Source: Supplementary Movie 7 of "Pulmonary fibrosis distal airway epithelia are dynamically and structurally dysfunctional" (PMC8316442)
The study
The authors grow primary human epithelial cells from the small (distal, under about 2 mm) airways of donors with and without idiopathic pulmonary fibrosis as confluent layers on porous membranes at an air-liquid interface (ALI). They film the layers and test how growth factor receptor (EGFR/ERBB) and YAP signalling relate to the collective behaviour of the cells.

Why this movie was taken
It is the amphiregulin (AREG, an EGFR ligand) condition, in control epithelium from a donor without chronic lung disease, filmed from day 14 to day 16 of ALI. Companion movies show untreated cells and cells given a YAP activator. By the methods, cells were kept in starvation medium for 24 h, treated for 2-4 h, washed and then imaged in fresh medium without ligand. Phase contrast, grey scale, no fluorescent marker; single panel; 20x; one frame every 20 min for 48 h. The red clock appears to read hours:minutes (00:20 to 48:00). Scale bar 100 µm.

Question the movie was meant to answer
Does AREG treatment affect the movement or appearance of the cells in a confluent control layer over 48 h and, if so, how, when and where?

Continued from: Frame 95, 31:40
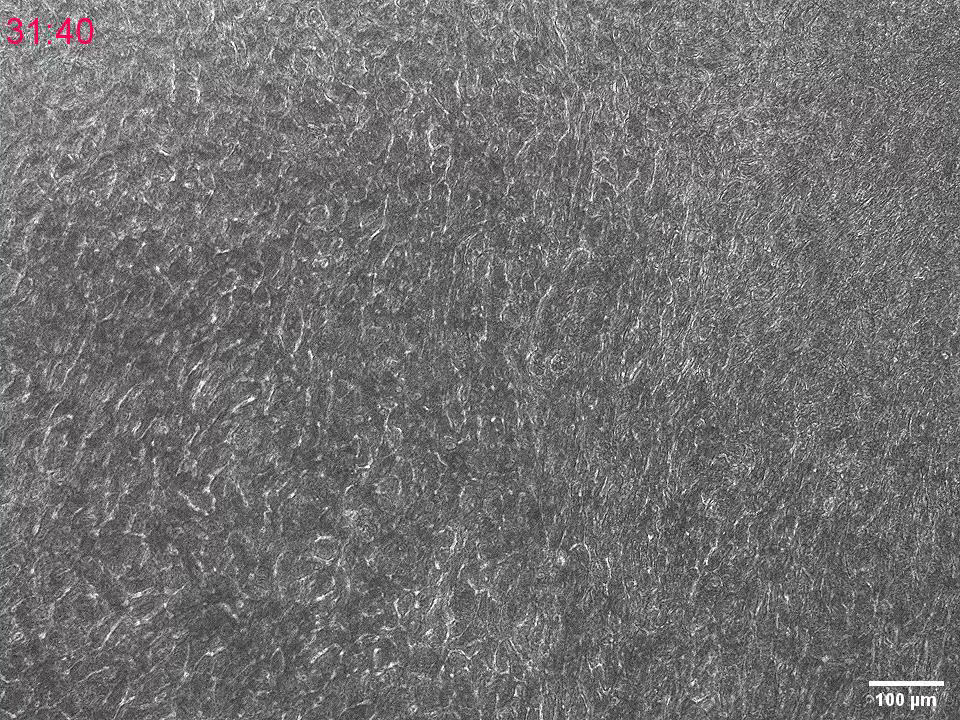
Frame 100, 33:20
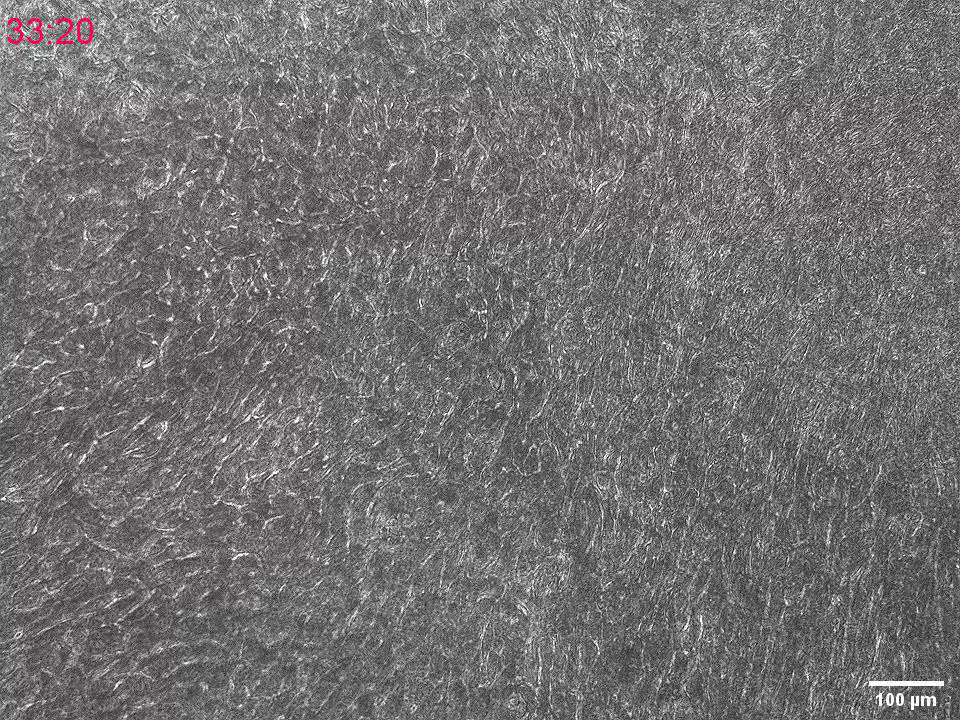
The two opposed streams strengthen, and the lower left changes sides. In the upper left and at mid-height, cells still run down and toward the centre, at 50-60 µm/h; a ring-like run of borders and a hooked one below it move together this way. Along the lower left, however, cells stop descending at about 32:00 and begin to climb toward the centre, reaching about 25 µm/h upward by 33:20. On the right, the long, parallel, upright cells climb at 60-65 µm/h, along their own axis. A rounded profile on the left stays fixed.

The streams now converge on the centre, so tissue there is being compressed as well as sheared, with no gap and no obvious pile-up; cells probably become narrower or taller, or leave the plane of focus.

On the left, oblique cells come to lie flatter. In the lower left they form shallow arcs close to their new heading, whereas at mid-height they still lie across the stream, so crawling along the long axis cannot explain all the motion. Cells upstream probably push or shear them through junctions where the streams meet. The layer remains closed and unjammed.

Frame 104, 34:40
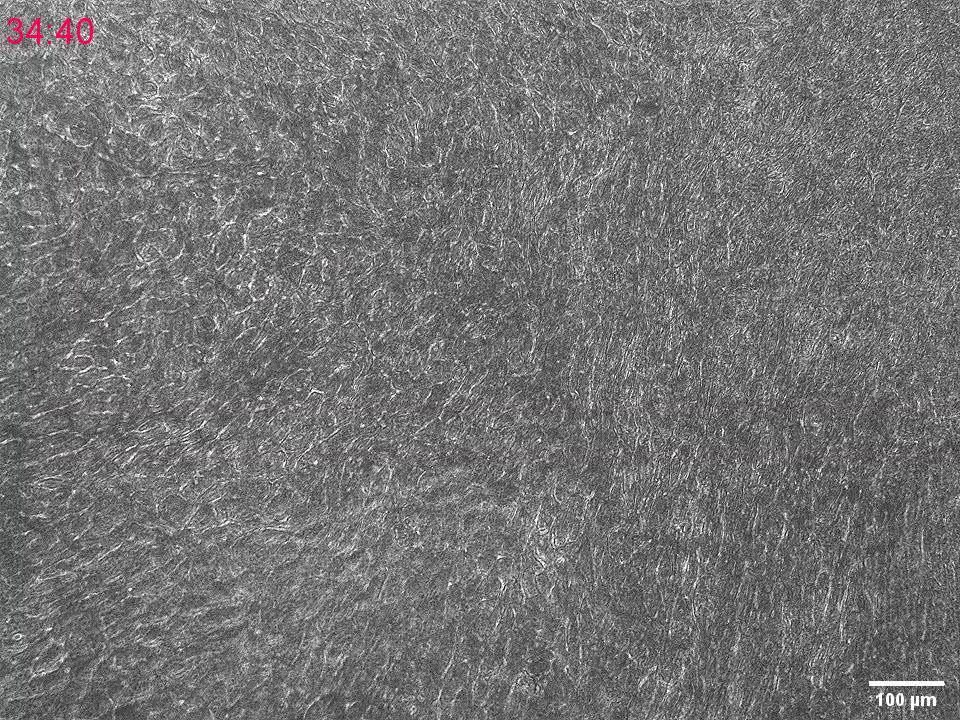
The left stream is turning into the climb on the right, so the opposed flows are merging into one curved path. At mid-height on the left, cells now travel almost level toward the centre. The ring-like group of borders I followed to 33:20 moves about 60 µm that way but only about 20 µm down, with almost no descent in the last 20 minutes. A second looped outline further down also moves nearly level. Only the upper left still descends, while the lower left climbs as it advances. Just right of centre, tissue rises about 70 µm in these 80 minutes, and further right nearly 90 µm, or about 65 µm/h. The path therefore runs level from the left, bends up through the centre and continues up the right side, past fixed rounded profiles; no returning arm closes it into a swirl.

Over much of the lower and middle sheet, cells now lie within about 20° of their heading: shallow and oblique on the left, upright on the right. This modifies my view that left-hand cells lie across the stream. Alignment and heading can converge, probably as shear and junctional pull turn both shape and crawling polarity. The layer stays closed and unjammed.

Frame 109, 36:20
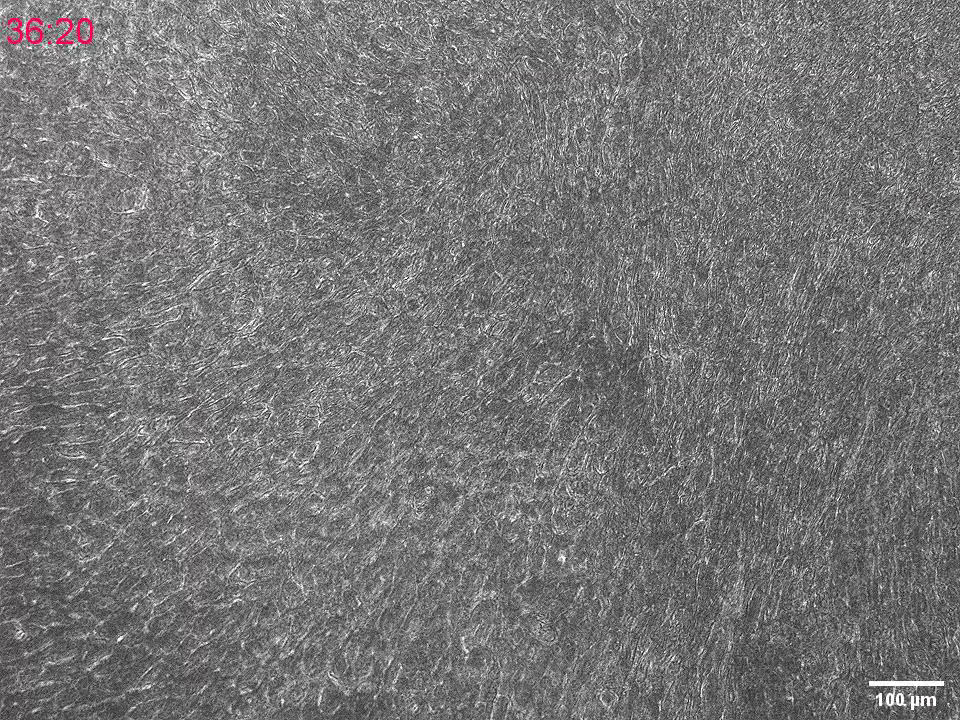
The curved stream tightens and its left arm now bends upward, while its upper-left source fades. At mid-height on the left, cells turn from level travel to a climb of roughly 30° toward the centre, at about 35 µm/h. Branched borders just right of centre rise 30-40 µm between 35:40 and 36:20, as the tissue around them does. The right side keeps climbing at 65-70 µm/h. In the upper left, the advance toward the centre falls from about 40 µm/h to nearly nothing by 36:20, so the stream is increasingly fed from the lower left. A rounded profile in the lower left stays put. The bright cluster I followed at 34:40 moves only 10-20 µm before losing contrast, so it may not belong to the stream.

Cells fan from shallow at the far left, through oblique, to upright right of centre, and this fan largely matches their headings. Near mid-height, oblique cells occupy ground held by upright ones at 34:40, with the boundary roughly 60 µm further right. Incoming cells are probably pressing on their neighbours and turning with them through junctional pull.

Wide borders fade in the upper left, again fitting focus. The sheet remains closed and unjammed.

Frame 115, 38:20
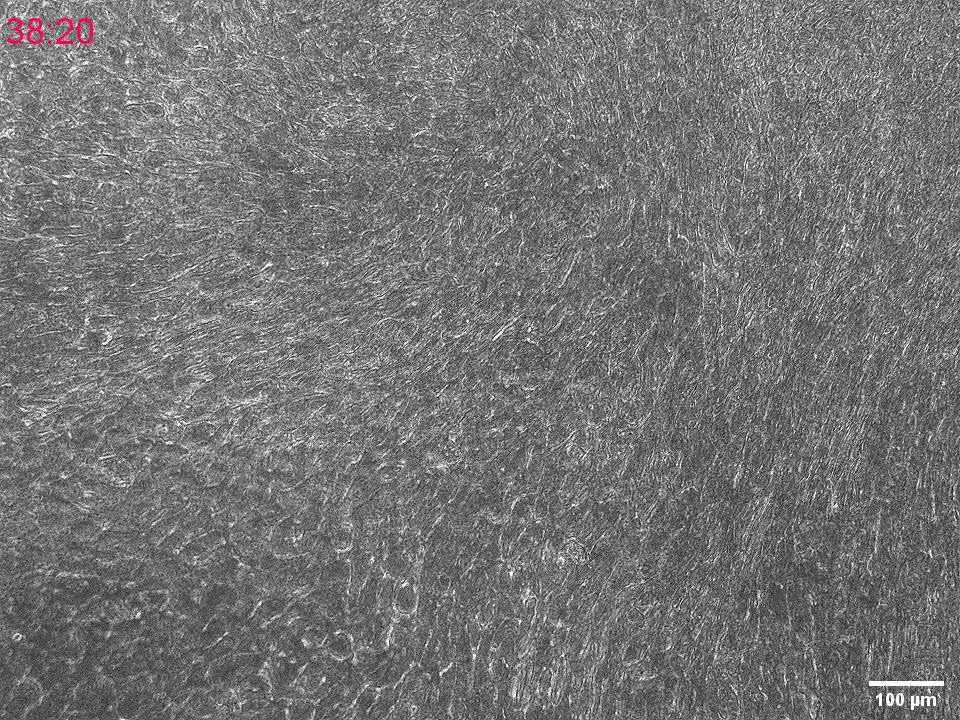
The left stream has reversed in the upper left, and the sheet is now parting sideways. From about 36:40, cells there stop advancing and start moving away from the centre, reaching about 35 µm/h leftward by 38:00; cells at mid-height on the left soon follow. The tissue from the centre to the right keeps going the other way, up and rightward at 50-70 µm/h. A darker patch just right of centre is carried with it, roughly 100 µm up and 70 µm across. The climbing tissue of the lower sheet feeds both sides. A rounded profile in the lower left stays put, so the reversal belongs to the cells.

The boundary of the upright cells still shifts about 100 µm further right in the upper half, but it is carried by that rightward flow rather than pushed by a stream from the far left. With two packs drawing apart, the cells between them are probably pulled through junctions, since no gap opens.

Mid-height on the left, cells stay elongated at a shallow angle, now close to the axis of stretch. Below them, oblique alignment gives way to a looser network with rounded outlines from about 37:20; less-aligned cells may be arriving from below, but focus could create this look.

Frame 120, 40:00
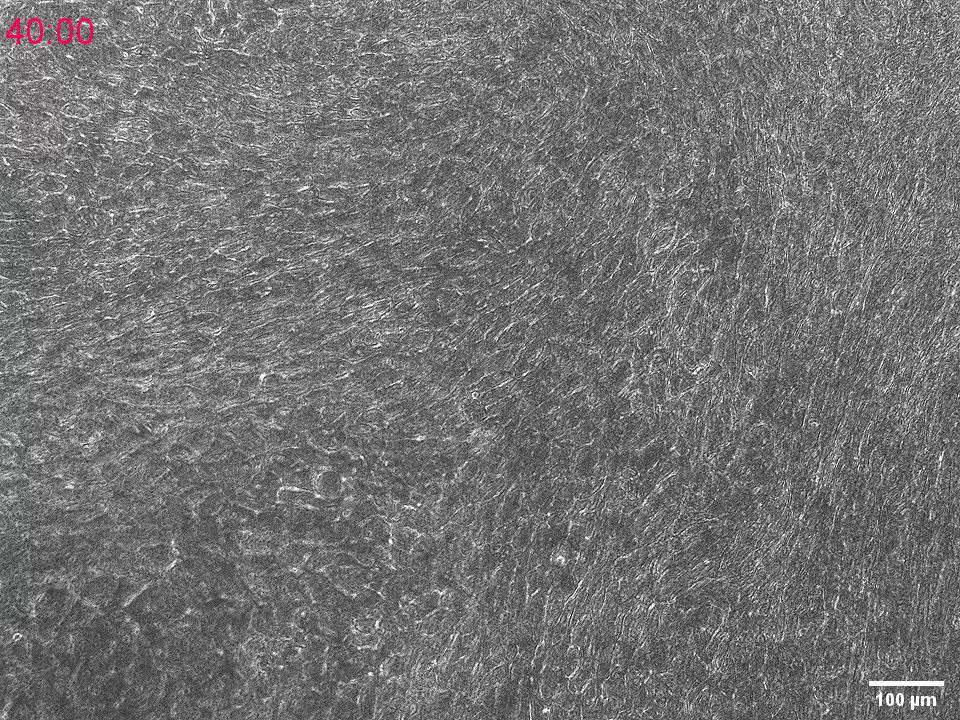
The sheet continues to part sideways. On the left, from the upper edge to mid-height, cells flow away from the centre at 35-50 µm/h, while cells from the centre to the right run up and rightward at up to about 80 µm/h, the fastest yet. The darker patch right of centre and a looped outline beside it are carried along this rightward, flatter path, at about 60-65 µm/h. Between the two flows, cells left of centre move little sideways. Tissue from the lower edge climbs at about 40-50 µm/h and supplies both sides. The rounded profile in the lower left stays fixed.

This draws the tissue out sideways by nearly a tenth each hour without opening a gap. Cells probably lengthen and thin, and cells entering from below help to fill the space. In the upper left, cells that sloped down toward the centre become nearly level, as do those at mid-height: they lie along the stretch, while their neighbours on the right remain oblique to upright along their own path. Strain passed through junctions would order cells in this way even where they hardly advance.

The looser network in the lower left persists, but its borders change too much to track, so focus remains possible. The sheet stays closed, without jamming at 40 hours.

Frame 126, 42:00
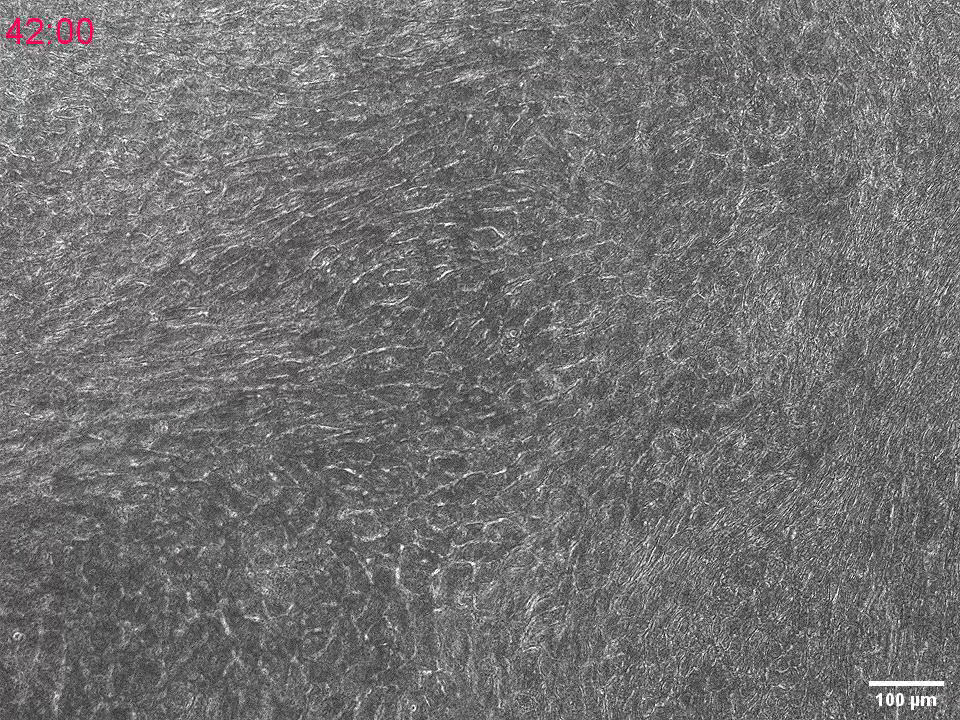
Tissue from the lower sheet keeps climbing and fanning out to both sides. Low on the left and below the centre, cells rise at 40-55 µm/h. Higher up, those on the left turn away leftward and those from the centre across turn up and rightward. A cloudy patch just below the centre takes the rightward branch, about 60 µm across and 50 µm up by 41:20, near 57 µm/h; a pair of long borders to its left follows a similar path from 40:20 to 41:00. Two rounded profiles stay fixed. The parting is losing strength: the leftward flow fades toward 42:00, and the right side slows from about 65 to 45 µm/h.

The level and shallow cells at mid-height on the left are now strongly aligned, lying along the axis on which the sheet has been drawn out. Around the tracked borders, rounded outlines also give way to elongated, shallow cells by 42:00, as if cells from the looser network are stretched when they enter the diverging region, though replacement by incoming cells is possible. Movement of the borders weakens focus as the sole explanation for that network.

The layer stays closed. The slowing could mark another change of heading rather than jamming, since the lower tissue still climbs at full pace.

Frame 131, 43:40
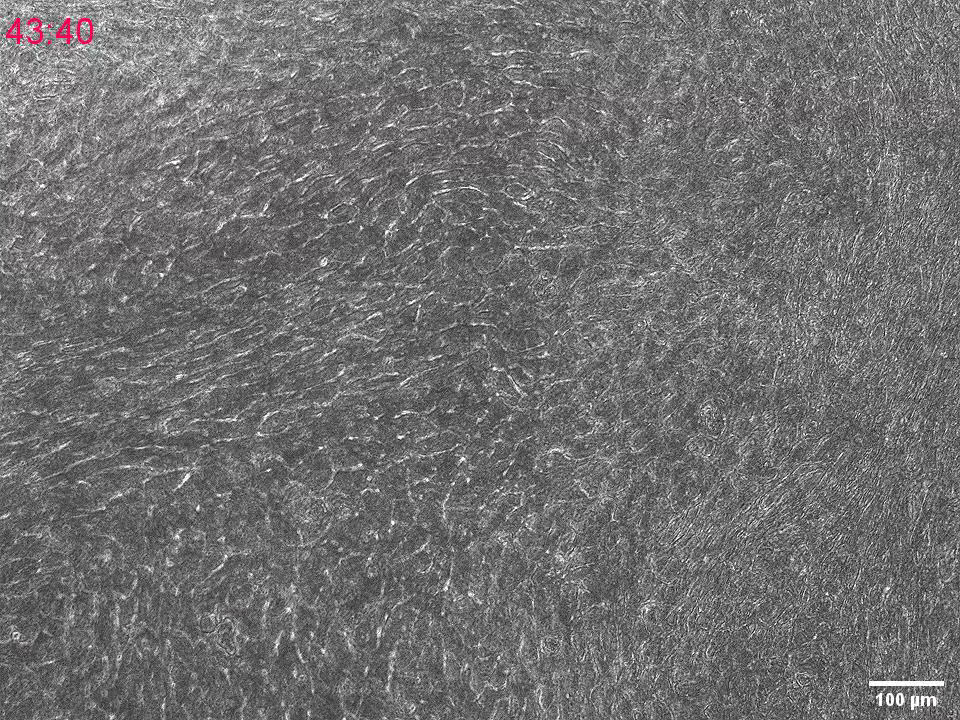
The left side reverses again, from moving away to advancing toward the centre. The sheet first slows to about 36 µm/h at 42:20-42:40, among its slowest moments. Cells at mid-height on the left then turn rightward, reaching nearly 60 µm/h by 43:40, and those in the upper left follow after about 43:00. A looped outline in the upper left, followed from 43:00 to 43:40, moves up and toward the centre with them, past a rounded profile that stays fixed. Lower cells keep climbing at about 50 µm/h and lean toward the centre. The right side has slowed further, to about 25 µm/h or less, so the new stream is driving into slower tissue.

As in earlier reversals, speed dips while headings conflict and recovers once neighbours agree, which would fit crawling polarity being reset through junctions. In the upper left, almost level cells become oblique, rising toward the centre.

Above the centre, borders bend into a shallow arch, clearest at 43:20-43:40. It lies where the rising tissue meets the slow right side; cells there probably turn or buckle as the strain is passed on. Rounded outlines again occupy ground held by shallow cells at 42:00, so those cells may have moved on rather than changed shape. The sheet stays closed.

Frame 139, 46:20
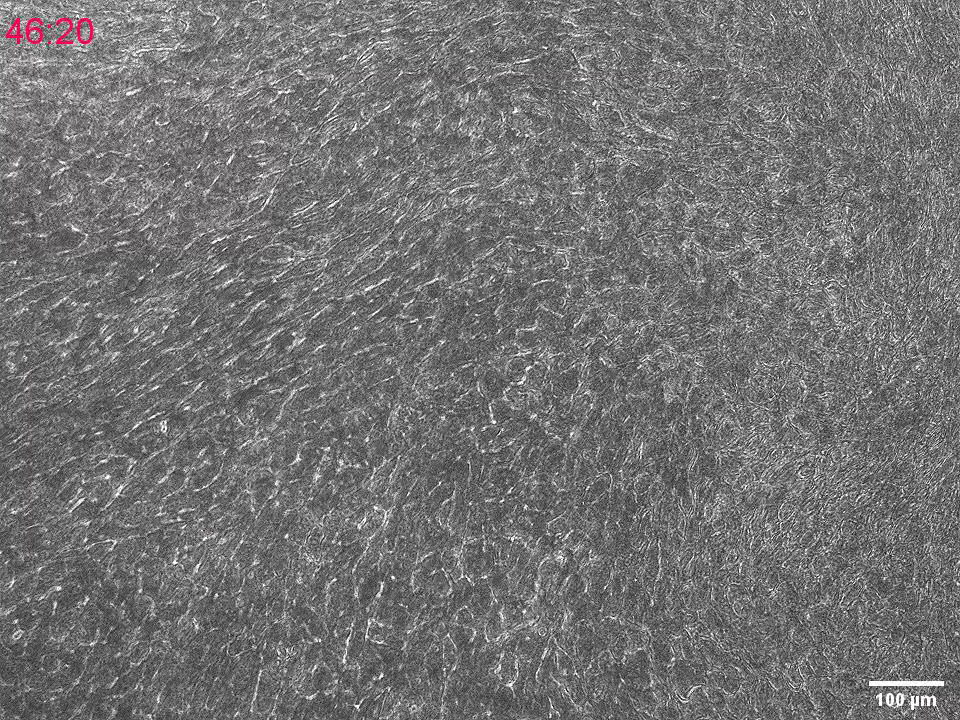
The sheet has regained a common heading and is moving fast again. Nearly all of its cells now travel up and rightward, at about 60 µm/h on average and 70-80 µm/h on the left. The right side starts slow, but its lower part has picked up to about 55 µm/h by 46:20. Two rounded profiles within the left-hand stream stay fixed, so the field has not drifted.

On the left the heading steepens, and the cells steepen with it: shallow cells at mid-height tilt progressively upward toward the centre by 46:20 and lie within about 15° of their path. Here shape, heading and speed agree, as expected when cells share one crawling polarity and pull on neighbours along it. Below them, rounded outlines give way to oblique cells, so alignment extends downward. Because the lower left flows strongly in from the side, ordered cells have probably been carried in, though stretching in place could add to it.

The arch above the centre lasts until about 45:40 and then flattens. It spans the step from the fast left stream to the slow upper right, so it probably records cells bent by that difference in speed; it relaxes as the right begins to move.

The layer stays closed and unjammed past 46 hours.

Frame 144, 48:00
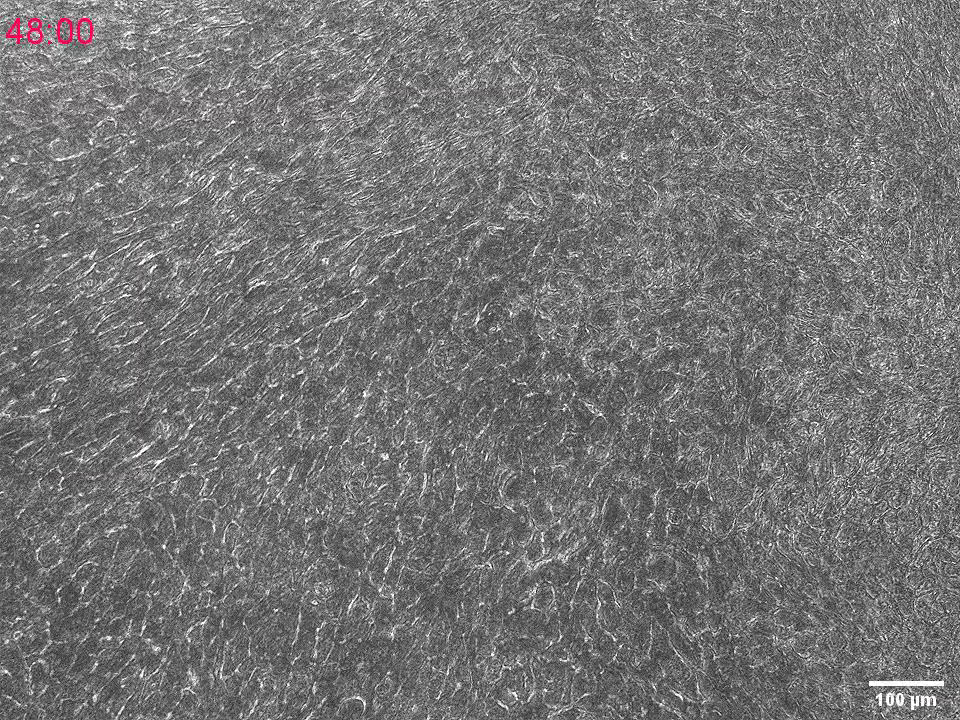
The sheet ends the recording as one fast, coherent flow up and rightward, at about 60 µm/h. The right side is now fully part of it: cells on the lower right reach nearly 70 µm/h, while the upper right climbs at about 30 µm/h. In the lower centre, a long border rises about 100 µm and shifts some 50 µm away from the left. It keeps its slope as it passes a rounded profile that stays fixed. A ring-shaped outline below it travels the same way. Neighbours are carried together past a stationary object without visible deflection, so that object is probably not a strong obstacle to them.

On the left, cells remain strongly aligned with their path. In the lower left they stand only about 10° steeper than at 46:20 and stay ordered, although rounded outlines reappear among them, perhaps through arrival from below or focus.

Across 48 hours this closed layer has repeatedly changed heading, and has twice lost and regained agreement between its parts, without jamming anywhere in the field. That fits a mobile state outlasting the AREG pulse, maintained perhaps by ligand the cells shed or by lasting changes in gene expression, neither of which is visible here.

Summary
This confluent small-airway epithelium flows as a collective: cells crawl over the membrane while junctions, inferred from the closed layer, probably couple them. Motion is present from the first hour, at about 28 µm/h, and builds to about 60 µm/h by 12:00-15:00, when nearly the whole field heads up and leftward. It slows to about 35 µm/h by 20:20-23:00. From about 24:00 the sheet splits, the upper half climbing and the lower half descending, so by 28:00-29:40 there is almost no net heading although cells still move at about 33 µm/h. Opposed streams form (left down, right up) and merge by 34:40 into one curved path. From 36:40 the upper left reverses and the sheet parts sideways; speed dips again near 42:30. The left then turns back, and by 44:00-48:00 almost all cells run up and rightward at about 60 µm/h. Rounded profiles stay fixed throughout. Cells are weakly aligned on the first day and clearly aligned from about 28:00. EGFR-ERK signalling, perhaps renewed by shed ligand, could sustain traction, but none is visible.

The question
Yes, compared with the untreated companion. After AREG, cells across the whole field move from the first hour to 48:00, at about 30-60 µm/h; the untreated layer shifts only a few micrometres in 6-12 h. The YAP-activated companion also flows, mostly at 25-45 µm/h. Appearance changes too: local alignment roughly doubles between 23:00 and 30:00 and persists, while the untreated layer stays weakly aligned. No gap opens. Wider borders and rounded outlines remain confounded by focus or height. This fits reports that AREG makes bronchial ALI layers flow at about 33 µm/h, and that EGF-induced flow in keratinocytes starts after several hours and needs new transcription (PMC12866692). Limits: one field per condition, no recording before treatment, and unknown donor matching. The movie does not show which signal acts; replicate donors, an ERK reporter and EGFR blockade after washout would.

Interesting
First, the sheet loses and regains a common heading. Agreement between its parts is almost complete at 12:00-22:00, nearly absent at 28:00-29:40, and almost complete again by 44:00, while cells never stop. Traction may persist as polarity is reset through neighbours. Confidence is high in the pattern, low in the cause. Wider-field velocimetry with an ERK reporter would test it.

Second, cell shape follows tissue stretch better than direction of travel. Cells stand upright as the halves draw apart vertically (26:40-30:40) and lie level on the left as the sheet parts sideways (38:20-42:00), whereas heading and shape agree only at times (34:40, 46:20). Strain passed through junctions may set elongation. Confidence is moderate, since single outlines are blurred. Membrane-labelled cells with stress mapping would test it.

Third, the tissue in view alternately spreads and gathers, by up to about a tenth of its area per hour near 26:00 and 33:00, without a gap. Cells may thin and thicken, or move between layers; motion of the focal plane cannot be excluded. Confidence is moderate. Confocal height and nuclear density over time would distinguish these.

